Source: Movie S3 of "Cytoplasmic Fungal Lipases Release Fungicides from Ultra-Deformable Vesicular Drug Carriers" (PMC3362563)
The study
The author uses live imaging and electron microscopy in hyphae of the model fungus Ustilago maydis to study how drug-loaded lipid vesicles (Transfersomes, carrying terbinafine) interact with fungal cells, and which cellular processes are involved.

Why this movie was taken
It is a control for an inhibitor used in the study, the ionophore CCCP, which blocks cell respiration and is meant to lower ATP. Dynein motors serve as the readout. The strain (AB33G3Dyn2) carries the dynein heavy chain tagged with three GFPs, so the grey-scale signal is dynein. Left panel: hyphae with the solvent DMSO (control). Right panel: hyphae after 45 min in CCCP (the on-screen label "no ATP" is the author's; the dose is given as 100 µg/ml in the text but 100 µM in the methods). The printed clock (seconds and milliseconds) runs from 00.000 to 08.860. Scale bar 5 µm.

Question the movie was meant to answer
How does GFP-labelled dynein behave in hyphae treated with CCCP compared with solvent alone?

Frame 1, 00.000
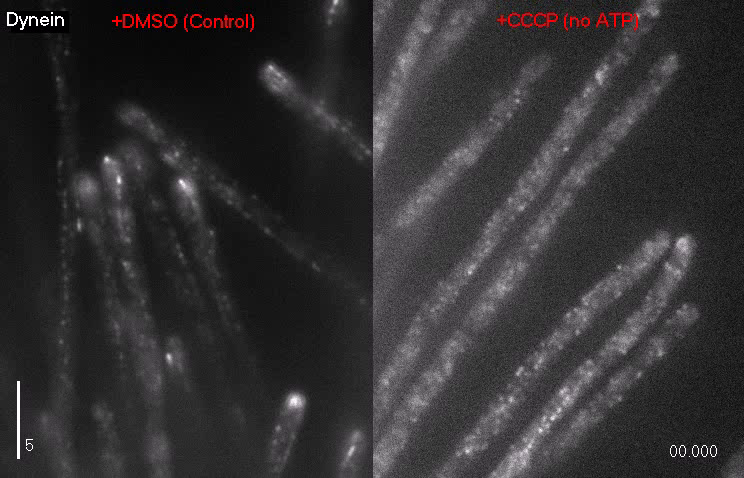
These are tip-growing hyphae of *Ustilago maydis*, whose cytoplasm is served by long microtubule tracks. From other work in this fungus, microtubule plus ends near the growing tip face outward. Kinesin-1 carries dynein to them, and dynein waits there in a comet-like pool until it leaves on cargo such as early endosomes, walking back toward minus ends. Both motors hydrolyse ATP at each step, so dynein's position and movement should report the cell's energy supply. CCCP carries protons across the inner mitochondrial membrane, collapsing the gradient that drives ATP synthesis. The test is whether dynein still moves after 45 min of this.

In solvent, dynein is already polarised: several hyphae hold bright spots or short streaks at or just behind the apex, probably motors gathered on plus ends, with fainter puncta strung along the shaft that could be motors in transit. In CCCP-treated hyphae, dynein is spread as many puncta and haze along the whole length, and most tips lack a strong pool, though one apex is somewhat brighter. That fits failed delivery to, or retention at, plus ends, but a still frame cannot show whether anything moves. The treated panel's higher background suggests different contrast scaling, so distribution is a safer comparison than brightness.

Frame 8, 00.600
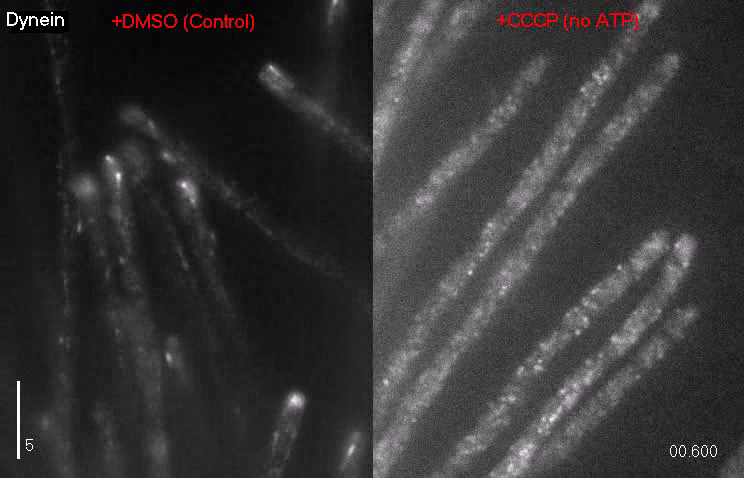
In solvent, dynein is already travelling along the shafts. In the long, nearly straight hypha a punctum shifts steadily by about 1 µm in these 0.6 s, a speed of 1 to 2 µm/s that only a motor would give; its apex is out of view, so I cannot say whether the run is toward or away from the tip. This turnover is why the shaft puncta do not keep the same pattern, although the thinning along the long oblique hypha could partly be photobleaching. The brightest apical spots stay at the tips, as expected of dynein waiting on plus ends. One bright subapical spot is not fixed: it closes on its apex by about 0.4 µm, perhaps as motors gather at the plus end.

In CCCP, several distinct puncta stay put, including a bright one midway along a long hypha. Others flicker locally without clear progress along the axis. That suggests stalled motors, probably still bound to microtubules or cargo, though 0.6 s is too short to exclude slow or rare movement.

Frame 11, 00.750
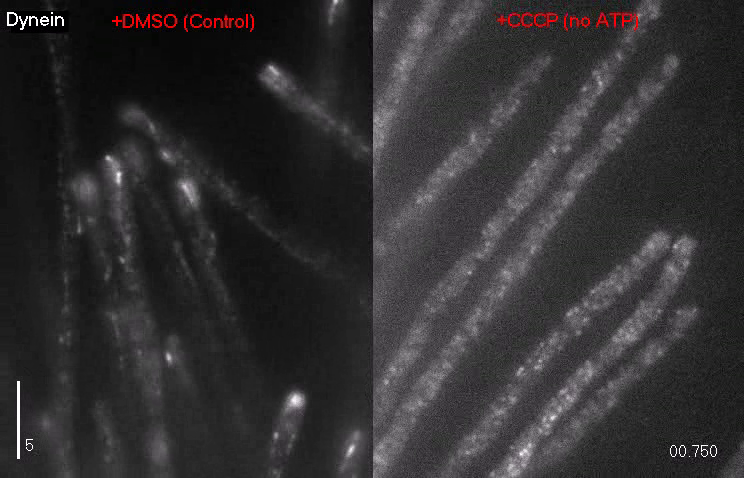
Over these 0.15 s, a motor running at 1 to 2 µm/s would cover only about 0.2 to 0.3 µm, so small shifts are all that can be expected. In solvent, the apical dynein pools stay anchored, although one bright tip spot lengthens into a short streak, perhaps because motors are redistributing along the plus-end region. The shaft signal rearranges: streaks in the mid-shaft change shape, and the long oblique hypha shows a fuller string of puncta again. That recovery argues against bleaching as the main cause of the thinning I noted earlier, and fits motors continuing to move along the tracks.

In CCCP, the hyphae and the background between them dim together, which points to an illumination or display-gain change rather than dynein release. The bright mid-hypha punctum dims where it sits, and the clustered puncta in a neighbouring hypha largely keep their arrangement. Immobile motors remain the best reading, but one short step cannot prove arrest or show that ATP is gone.

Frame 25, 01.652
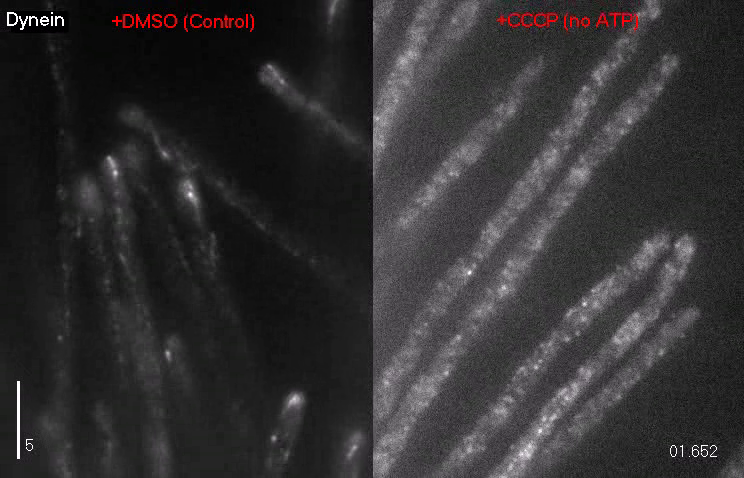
In solvent, dynein now visibly leaves an apical pool. In the hypha lying apart from the main group, a bright spot slides rearward from the tip by about 1 µm between 00.750 and 01.652, near 1.2 µm/s, the expected direction for dynein walking off plus ends. In another hypha the apical pool's own bright spot creeps back from the apex at about 0.6 µm/s, perhaps as its plus end shortens or as motors leave slowly. In the long, nearly straight hypha a punctum runs about 1.7 µm along the shaft at roughly 1.6 µm/s, and another shaft starts a run away from its tip. A thin bent streak behind the oblique hypha's apex probably traces motors along a microtubule.

In CCCP, dynein stays put over an interval in which these control motors cover a micrometre or more. The punctum midway along a long hypha has kept its place since the movie began, and the row of puncta in the next hypha keeps its layout while single spots flicker. This fits ATP-starved motors held on microtubules or cargo. The treated hyphae have recovered brightness, so their shared dimming was not dynein loss.

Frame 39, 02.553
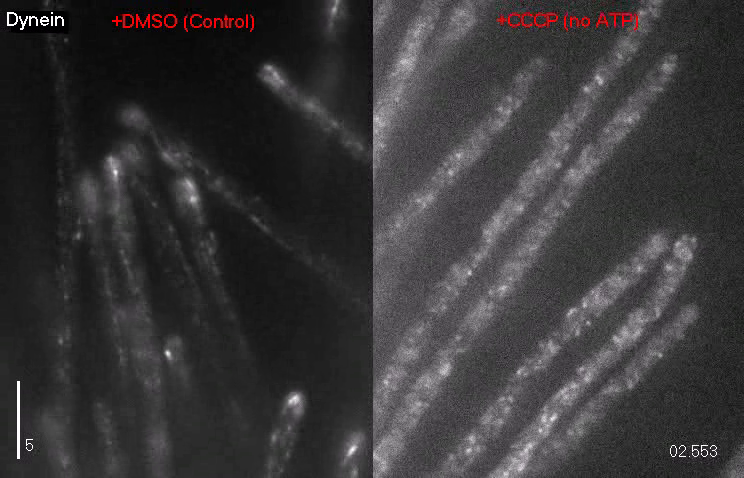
In CCCP, dynein shows no sustained transport. The mid-hypha punctum has held its place for the whole 2.5 s so far, although it varies in brightness; a control motor would have covered 3 µm or more. That strengthens the case for stalled motors. The cytoplasm is not frozen, however: the neighbouring hypha's punctum fades without a visible departure, and clustered puncta in the next hypha rearrange over less than about a micrometre without a consistent direction. Thermal jostling, local binding or focus changes could explain this without motor stepping, though residual short movements remain possible.

In solvent, dynein runs in both directions. The spot that left the apical pool continues to nearly 2 µm behind the tip before it is lost. In a neighbouring shaft a faint punctum travels away from its apex at about 1.1 µm/s, and in another one a punctum moves toward the tip at about 1.7 µm/s, as dynein delivered by kinesin would. The drifting apical spot comes to rest about 1 µm behind its tip. In the long, nearly straight hypha the run ends near 02.1, and a punctum at the same place then heads back the other way, probably the same motor group reversing. Tip pools persist throughout.

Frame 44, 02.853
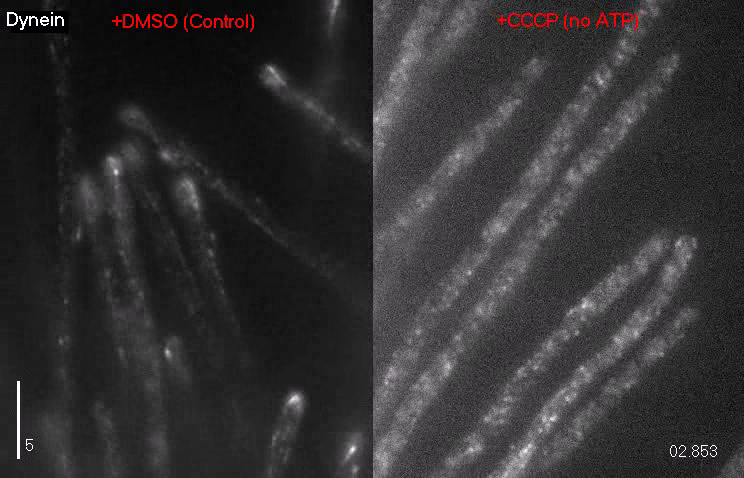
In solvent, dynein keeps moving even within 0.3 s. In one hypha a line of puncta stretches along the shaft, and a faint run away from the apex, begun at about 01.2, continues through it. The bright subapical spot in front weakens into a diffuse cap; those motors may have joined the line, but I cannot link the two. In the long, nearly straight hypha one punctum advances about 0.4 to 0.5 µm, near 1.5 µm/s, and the punctum that had just reversed moves on by about 0.4 µm. Behind the oblique hypha's apex, the scattered puncta give way to one compact spot. Not every control motor moves: a punctum low on the straight hypha stays put, probably paused or bound.

In CCCP, the mid-hypha punctum is still in place after about 2.85 s, and the bright cluster near the base of another hypha stays put, though both fade. A spot in a third hypha brightens without visible approach. Dynein therefore still shows no directed transport; a pause alone is not diagnostic, but its prevalence here supports stalling.

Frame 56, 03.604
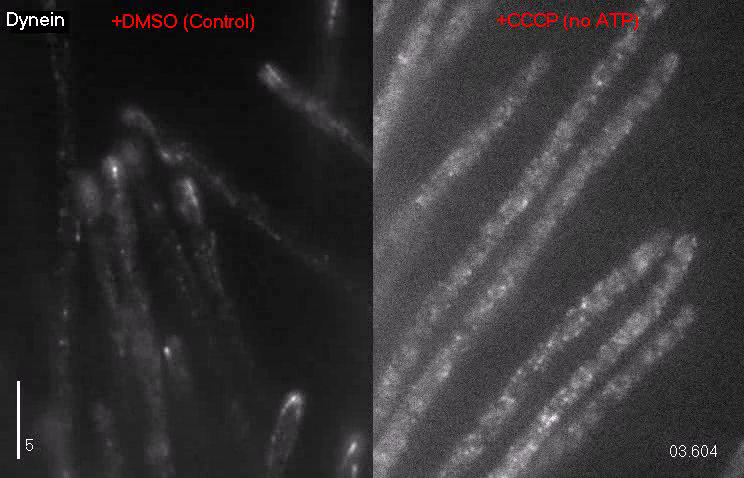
In CCCP, dynein again stays put through 0.75 s, enough time for a control motor to cover about a micrometre. The bright basal cluster keeps its position, as does a punctum midway along the neighbouring hypha, though both vary in intensity. A bright spot in a longer hypha appears without visible approach, so local binding or focus is likelier than delivery. Immobile motors remain the best explanation, although movement of the dimmer ones could be lost in the haze.

In solvent, moving and paused dynein lie side by side on one shaft. The low punctum of the long, nearly straight hypha is still paused, while the punctum that reversed earlier runs about 0.8 µm toward it, at nearly 1 µm/s, and ends about 2 µm away. The pause is therefore a state of that motor group, not a lack of energy in the cell. In the hypha lying apart from the main group, a faint punctum moves more than a micrometre toward its tip, at about 1.4 µm/s, as kinesin-delivered dynein would. The subapical pool that had weakened sharpens again into a streak, so its motors had not all left. Another apex shows dynein along its curved edge, perhaps on peripheral microtubules.

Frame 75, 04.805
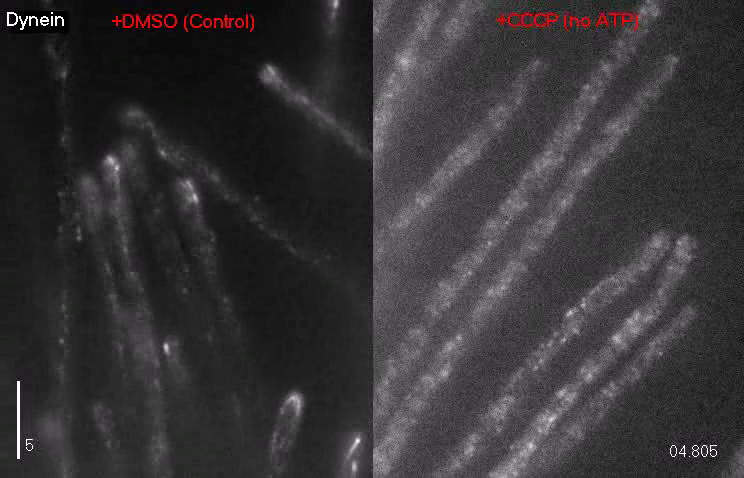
In CCCP-treated hyphae, dynein remains arrested over 1.2 s, time for a control motor to cover about 1.5 µm. Two puncta are good landmarks: one low on a long hypha, and a bright one in the neighbouring hypha where a row of puncta trails behind it. Both keep their places while varying in brightness, and the row keeps its general layout. This is what motors held on microtubules or cargo without enough ATP to step would look like. The bright basal cluster, by contrast, loses its compact shape and becomes a dimmer group of spots. Nothing visibly travels away from it, so local jostling, unbinding or focus change is likelier than transport.

In solvent, one motor group shows dynein's two-way traffic. On the long, nearly straight hypha the moving punctum slows, turns at about 04.2 and sets off back the way it came at about 1.3 µm/s, probably because the motors pulling its cargo switch. The punctum low on that shaft is still paused. Further along, another punctum begins to move the same way. Behind the subapical pool, the faint run away from the tip continues. The tip pools persist, and one streak becomes a compact spot nearer its apex.

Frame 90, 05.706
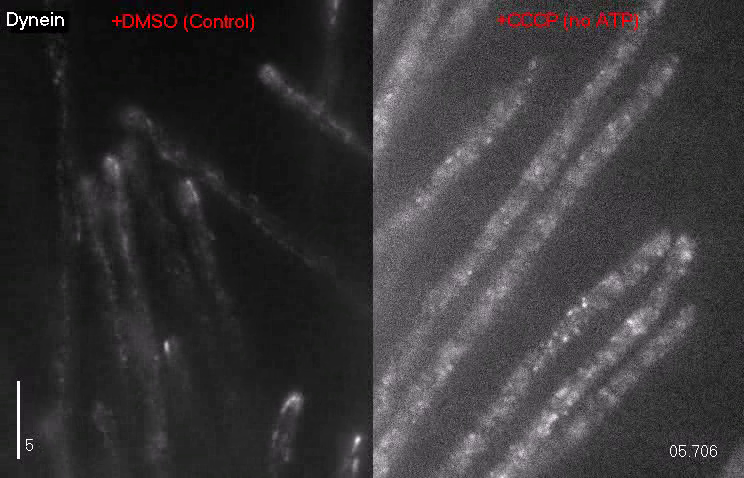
In CCCP, dynein stays stalled over another 0.9 s, enough for a control motor to cover more than a micrometre. The bright punctum at the head of the row is the clearest case: it holds its position, while the puncta behind it sharpen and fade without moving together in either direction. A longer hypha shows how flicker can mimic transport. One spot fades and another, about 2 µm away, becomes prominent, but both are present at 05.256 and each stays in place. They are therefore probably separate bound motor groups, not one dynein making a run. ATP-starved motors held on microtubules or cargo still fit best, although ATP itself is not measured.

In solvent, the punctum that turned on the long, nearly straight hypha keeps running, covering about 1.2 µm at 1.3 µm/s, while a second one on the same shaft moves the same way. The low punctum, paused since the start, finally edges along the shaft and is lost by about 05.6. In the oblique hypha a punctum moves away from the tip at about 1.1 µm/s, so its changing beads are at least partly transport. The apical pools persist but soften, and the control hyphae dim overall, probably partly from bleaching. One mid-shaft punctum lingers to about 05.4 before disappearing, as a paused motor might.

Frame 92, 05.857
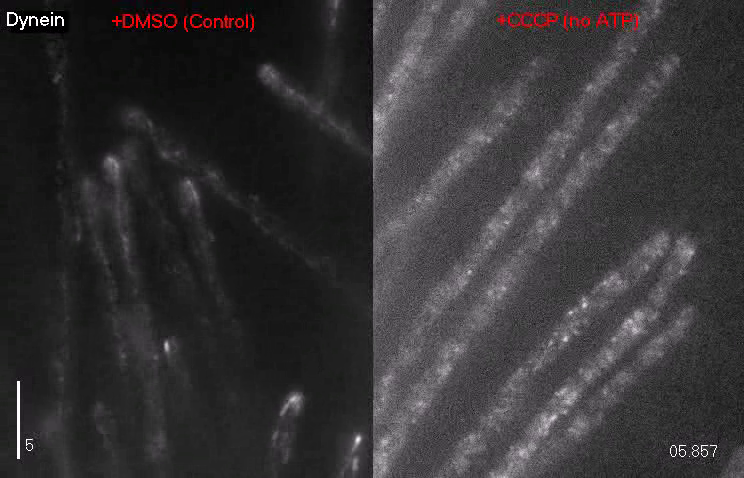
In CCCP, dynein remains arrested. Although 0.15 s is short, a control motor would shift by about 0.2 µm. Instead, three bright puncta in the row keep nearly the same positions and spacing, and the low punctum on the long hypha also stays put. Keeping their spacing argues against independent stepping and fits motors held on microtubules or cargo, probably for lack of ATP. The haze and many faint puncta dim together in several hyphae, so focus or illumination is likelier than sudden release of dynein.

In solvent, the returning punctum on the long, nearly straight hypha moves on by another 0.2 µm, so the same small step that shows nothing in CCCP is enough to continue a run here. The apical pools persist. The compact bright spot lower among the hyphae looks still in this step, but since the start it has crept about 0.7 µm toward its apex, roughly 0.1 µm/s. That is too slow for a walking motor and fits dynein riding a growing plus end. Along the oblique hypha, the far shaft signal becomes slightly more continuous, perhaps as dynein shifts along a microtubule.

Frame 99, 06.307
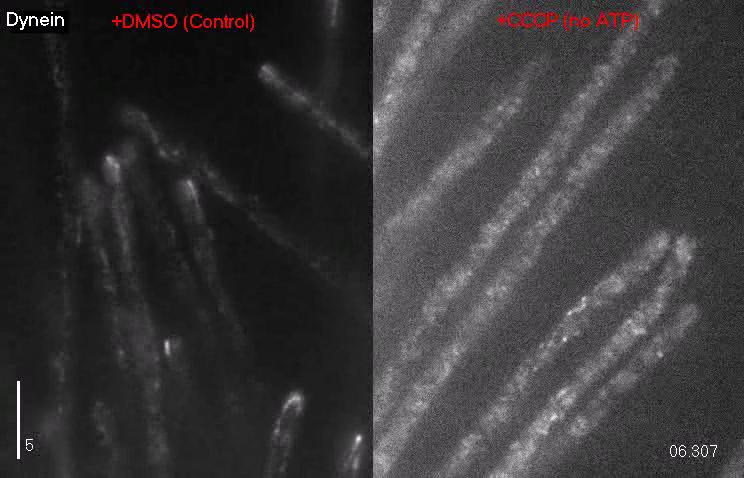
In CCCP, dynein is still arrested after another 0.45 s, in which a control motor would cover about 0.6 µm. The low punctum on the long hypha and the rearmost of the three row landmarks keep their positions, though the former fades. The other two become linked by a short streak without leaving their places. That could be additional bound motors coming into focus along a microtubule, or local jostling; neither needs ATP-driven walking. A spot near the tip of the lowest hypha brightens without visible approach, so it adds no evidence for delivery.

In solvent, dynein keeps its apical pools while runs continue behind them. On the long, nearly straight hypha the returning punctum covers another 0.6 µm at about 1.3 µm/s. In the oblique hypha one punctum near the apex moves rearward by nearly a micrometre and another far along the shaft also moves away from the tip, both in the direction of dynein-driven transport. One subapical pool sharpens into a streak, with a thin line of signal behind it, probably motors along a microtubule. The compact spot lower among the hyphae shows no run, so the contrast rests on the population rather than on any single spot.

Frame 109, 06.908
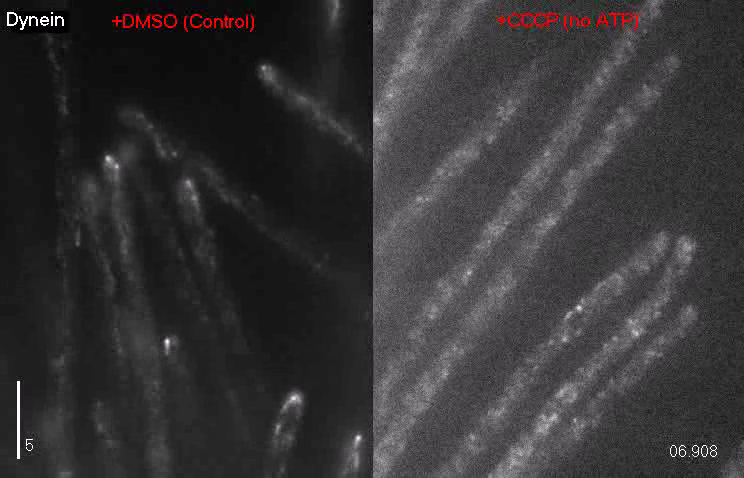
In CCCP, dynein still shows no sustained transport, though two neighbouring motor groups make a small local shift. At 06.608 the row's brightest spot sits about 0.35 µm further from the apex than its former head and then holds there for 0.3 s; by 06.908 the bead behind it also starts to edge the same way, while the rearmost landmark never moves. A brief ATP-driven step cannot be excluded, but two nearby groups shifting by a similar small amount and then stopping fits jostled cargo or microtubule better than a run. In an adjacent long hypha, a punctum appears by 06.457 without visible approach and stays fixed for 0.45 s, in which a control motor would cover about 0.6 µm. The spot near the lowest hypha's tip fades in place, so it too was probably flicker.

In solvent, dynein keeps its apical reservoirs but reorganises within them: one pool resolves into two compact spots, perhaps separate plus ends. The punctum near the oblique hypha's apex runs on rearward by about another micrometre, near 1.5 µm/s, and the returning punctum on the long, nearly straight hypha also advances. A short streak lies along a shaft further back, probably on a microtubule.

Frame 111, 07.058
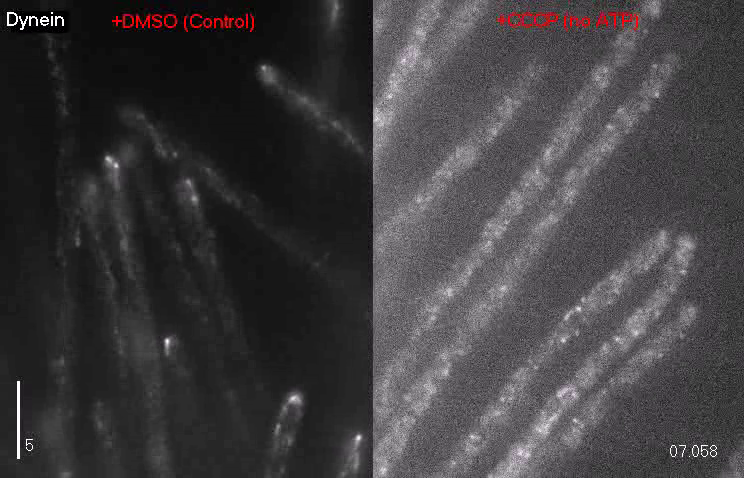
Dynein still shows no directed transport in CCCP. Over 0.15 s, a control motor would cover about 0.2 µm, yet the bright punctum at the head of the row and the rearmost landmark keep their places, as do two spots in the neighbouring hypha. The bead behind the head completes its small shift of about 0.4 µm, but the head does not follow, so the earlier displacement did not begin a run. In the adjacent long hypha, the punctum fixed since 06.457 fades and a spot about 1.8 µm further from the tip becomes prominent. One motor would have needed about 12 µm/s, so these are probably separate bound groups. Treated cells and the background between them brighten together, a display or illumination change, so this is not dynein recruitment.

In solvent, dynein stays pooled at the tips, with one apex still holding two compact spots, while a neighbouring subapical pool condenses into a brighter spot at its rear. Redistribution along plus ends could explain this, but so could focus. The long-running punctum on the nearly straight hypha moves on by a small step in the same direction.

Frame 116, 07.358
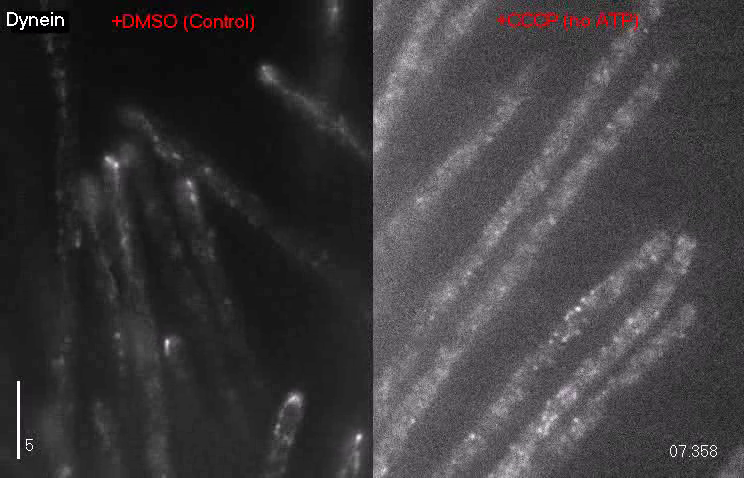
In CCCP, dynein still does not travel over 0.3 s, in which a control motor would cover about 0.4 µm. The head of the row keeps its place while a short streak beside it breaks back into separate beads. The rearmost landmark also stays but dims, and single spots in two other hyphae hold position. Dimming in place fits bound motors shifting slightly in focus better than motors leaving. In a long hypha, one spot disappears by 07.208 as another appears about 1.7 µm nearer the tip, then stays put. One motor would have needed over 10 µm/s, so separate stationary motor groups are likelier.

In solvent, the tip pools persist while dynein moves behind them: at one apex the two compact spots merge into a short bent streak, and a line sharpens along the shaft behind it, where a bright punctum begins to slide toward the tip. On the long, nearly straight hypha the run that began with the turn at about 04.2 nears its end after about 4 µm, and a new punctum sets off in the same direction elsewhere on that shaft. Puncta behind the oblique hypha's apex brighten in a new pattern.

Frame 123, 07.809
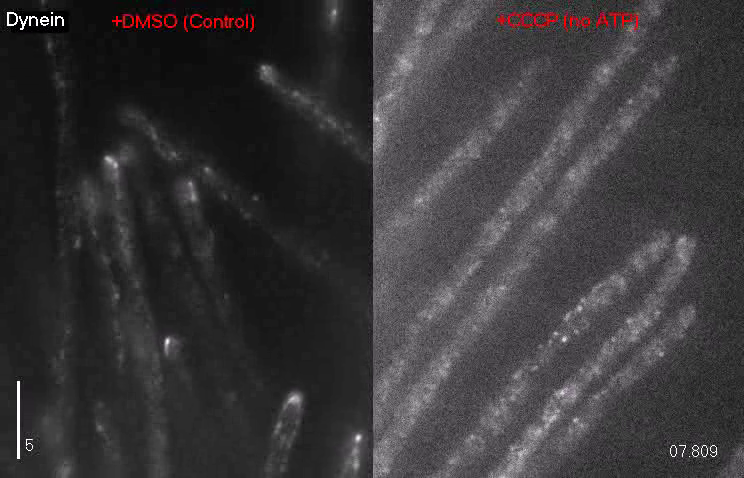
In CCCP, dynein remains held in place through another 0.45 s, time for a control motor to cover about 0.6 µm. The row gives a useful internal test: the head spot keeps its position while it dims, just as the rearmost landmark, which had dimmed, brightens again where it was. The two are about 2 µm apart and both stay visible, so this is not one motor moving back. The landmark's return supports bound motors varying in focus rather than detaching. A spot midway along a longer hypha and another near the base also fade in place, within a general dimming of the treated panel.

In solvent, several dynein runs proceed at once. On the long, nearly straight hypha two well-separated puncta move in the same direction, both at about 1.3 µm/s, each covering about 0.6 µm. In the hypha with the two-spot apex a bright punctum slides about 0.6 µm toward the tip, and along the oblique hypha another moves tipward, as dynein carried by kinesin would. Tip pools persist: one subapical string tightens into a short streak, and the curved-edge signal in the lowest apex weakens while its cap stays.

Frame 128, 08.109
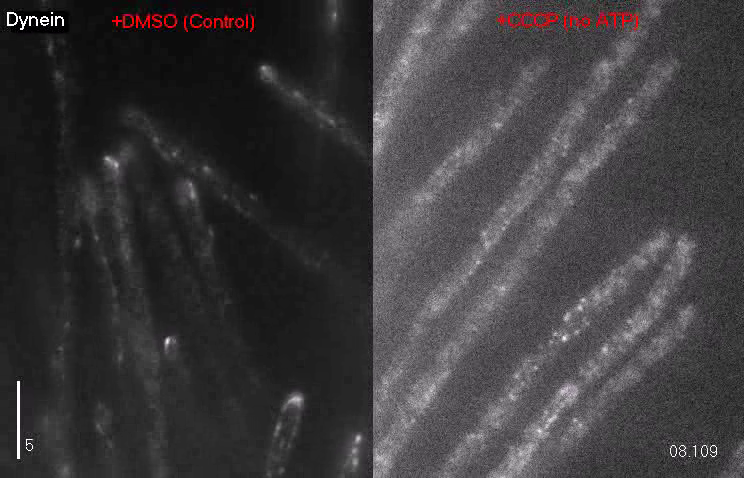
In CCCP, dynein remains held in place over another 0.3 s, in which a control motor would cover about 0.4 µm. The head of the row stays dim but exactly where it was, and the rearmost landmark stays bright and fixed. Having seen both change in brightness without moving, I read these as persistently bound motor groups. Puncta between them now outline a darker patch of cytoplasm, perhaps dynein around an organelle, though nothing here identifies one. In two longer hyphae, single spots sharpen in place by 07.959 and hold position for 0.15 s; the basal cluster brightens, then softens, without visible export.

In solvent, the runs continue. Both puncta on the long, nearly straight hypha move on by about 0.3 to 0.5 µm in the same direction, and the puncta moving tipward in the two-spot hypha and along the oblique hypha advance too, the latter by most of a micrometre. The oblique hypha's string breaks into separate beads, partly because its motors are moving at different times. The lowest apex regains signal along both flanks, so its earlier weakening was not lasting loss.

